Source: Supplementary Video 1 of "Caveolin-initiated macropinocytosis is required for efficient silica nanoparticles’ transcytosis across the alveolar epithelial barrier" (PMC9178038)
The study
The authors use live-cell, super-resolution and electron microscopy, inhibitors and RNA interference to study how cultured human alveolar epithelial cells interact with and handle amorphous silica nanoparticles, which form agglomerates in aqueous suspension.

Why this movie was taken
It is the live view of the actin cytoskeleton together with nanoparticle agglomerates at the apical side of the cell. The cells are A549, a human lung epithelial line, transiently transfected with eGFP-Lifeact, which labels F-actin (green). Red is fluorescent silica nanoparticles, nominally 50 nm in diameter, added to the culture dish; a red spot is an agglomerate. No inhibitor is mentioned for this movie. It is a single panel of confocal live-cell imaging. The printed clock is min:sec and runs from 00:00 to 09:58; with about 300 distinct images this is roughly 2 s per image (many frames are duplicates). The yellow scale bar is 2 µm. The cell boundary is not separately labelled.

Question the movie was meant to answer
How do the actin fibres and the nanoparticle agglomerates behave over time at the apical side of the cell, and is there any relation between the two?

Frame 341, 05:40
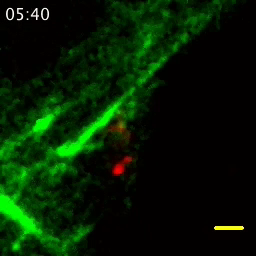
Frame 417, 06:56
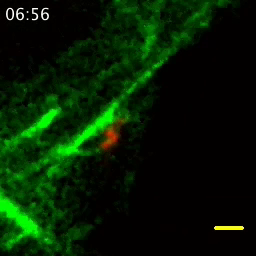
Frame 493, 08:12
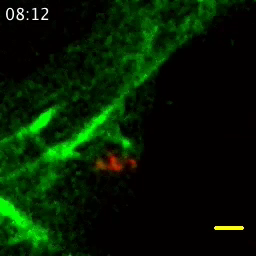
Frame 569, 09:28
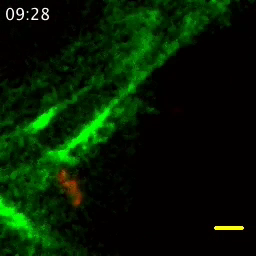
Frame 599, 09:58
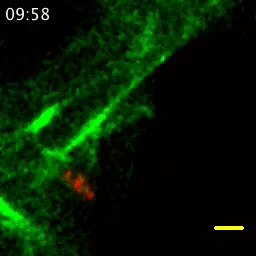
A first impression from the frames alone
A transient actin web and dense-tipped branch fill the gap after the silica swings out, then fold away as it makes its larger jump. Frames: the agglomerate has already swung off the bundle by 07:41, when only a short spur is present. A triangular web exists by 07:58, with a small Lifeact spot at the silica's outer lobe. By 08:12-08:15 the web is a branch ending in a dense tip near that lobe, and by 08:32 it points along the silica's departure path. At 08:49 the branch has become a web against the bundle while the silica is further away. Inference: the order argues against this actin causing the initial release. It allows a push during about 08:00-08:30, but fits the later jumps less well. A tip that first touches and then separates could equally be actin assembling inside a membrane link that stretches and then fails. This is the clearest test case in the movie for a relation between fibre and particle.

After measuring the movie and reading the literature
Actin branch trails the particle without clearly pushing it
In one event in one human lung cell, a clump of silica first comes away from an actin cable; about 20-30 seconds later a small actin branch appears behind it, its dense part stays about a micrometre away and is then left behind, which gives little support to the authors' suggestion that the branch pushes the clump but does not rule it out.

The tests that would decide this - membrane label, z-stack, inhibitor, pulled bead - are not in the data, and there is one event in one cell. A control that could be run went partly against a silica-specific branch: two spurs with no silica beside them, at about 01:00 and 05:20, are as bright as it is.

With that said, the branch is real. Actin area in the gap rises four- to six-fold depending on threshold, or 1.6-fold in plain mean brightness, and fades again while the main bundle and the field stay nearly constant.

Its order is informative. The silica is half a micrometre clear of the bundle at 07:28 and one micrometre clear at 07:37, but the web reaches half size only at about 07:58. In this imaging plane, the visible web therefore did not start the release, as the first reader argued. A Lifeact spot sits on the silica's outer lobe before the branch reaches that far, and a faint arc seems to join them. A dense spot then stays 1.7-1.85 µm from that lobe until 08:20, and the distance doubles by 08:47.

Silica moves in bursts, not one jump. Of six fast bursts from 07:26 on, two begin before the web, two begin with its outline 0.65-1.05 µm away, one ends with it 2.6 µm behind, and one goes backwards. Web size does not rise with speed. As the branch grows, the silica slows; from about 08:09 to 08:34 they shift equally along the bundle while the tip retracts towards it. That last interval is the part compatible with a push. The paper also reports unlabelled tethers of up to 1 µm (Fig. 6M), so a dark gap is not proof that no force passes.

I lean towards actin that follows the silica and is then left behind (about 42%), with ordinary margin remodelling close (35%) and a push less likely (18%). Pulled-bead work shows both actin growing behind a bead and a bare tether after the actin lets go (PMC6689027), but under applied force and different adhesion. Silica's speed is of the order reported for particles on retrograde-flowing actin (PMC2518865).

The authors noticed this episode: their legend cites 08:00-08:30 as a trailing fibre suggesting a push, and Fig. 2E appears to print it. What remains new is timing, spacing and burst counts for that single event. This is a caution about a published suggestion, not a new phenomenon.

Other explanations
1) Ordinary margin remodelling that happens to occur there, with silica carried by the same cortex (about 35%). FOR: 2 silica-free spurs as bright as the branch and a weaker late one; equal shift of tip and silica at frames 490-515; older green features drift the same way, more slowly by eye. AGAINST: placed and timed right after departure; silica outruns it.
2) Web pushes silica, as the authors suggest (about 18%). FOR: trailing position; parallel motion at frames 490-515; 2 of the 6 late bursts start with the web 0.65-1.05 µm away. The authors report tethers of up to 1 µm between the particle compartment and an unlabelled trans-Golgi granule (Fig. 6M), so force across a dark gap of about 1 µm cannot be excluded. AGAINST: 2 of 6 bursts begin before the web and 1 ends with it 2.6 µm behind; the tip retracts while silica advances; web area does not rise with silica speed (r -0.22, frames 449-561); tip-silica velocity correlation uninformative (max |r| 0.38, surrogate p 0.88).
3) A branch already present comes into focus (about 5%). FOR: red dips suggest some z motion. AGAINST: bundle brightness steady.
4) Bleed-through, duplicates or compression (below 1%): web survives red subtraction and four thresholds.

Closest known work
PMC9178038 (source; passages, Figs 2 and 6 and supplement text opened): same event and trailing fibre, read as a possible push. Left as new: timing, spacing and burst counts for this one event.
PMC6689027 (passages opened): laser-trapped beads pulled from HeLa filopodia; actin core grows behind the bead, detaches, or leaves a membrane tether lacking F-actin. Nearest outside match to follow-then-separate; differs in applied force, fibronectin adhesion and myosin X expression.
PMC2518865 (passages opened): HPV-16 carried on HeLa protrusions by actin retrograde flow at 2.2 ± 0.8 µm/min, same order as silica here; no trailing branch.
PMC8590015 (passages opened): actin-coated macropinosomes squeezed inward through gaps in the coat; no trailing branch falling behind.
PMC3891563 (search abstract only): propulsive actin comet tails.

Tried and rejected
Tip-silica velocity correlation: an apparent r of 0.61 at a lag in which the tip moves first, which would favour the push, fell to at most 0.38, p 0.88, in a longer window with surrogates. Cell-edge tracking: threshold-limited and mixed with web and silica signal. First spot-brightness comparison in silica-free areas used badly placed boxes; replaced by direct intensity readout, which went against a silica-specific branch. Frames are not pixel-identical (differences 3.2-4.5 grey levels), so 2 s sampling is taken from the brief. Movie S8 cannot test repetition.

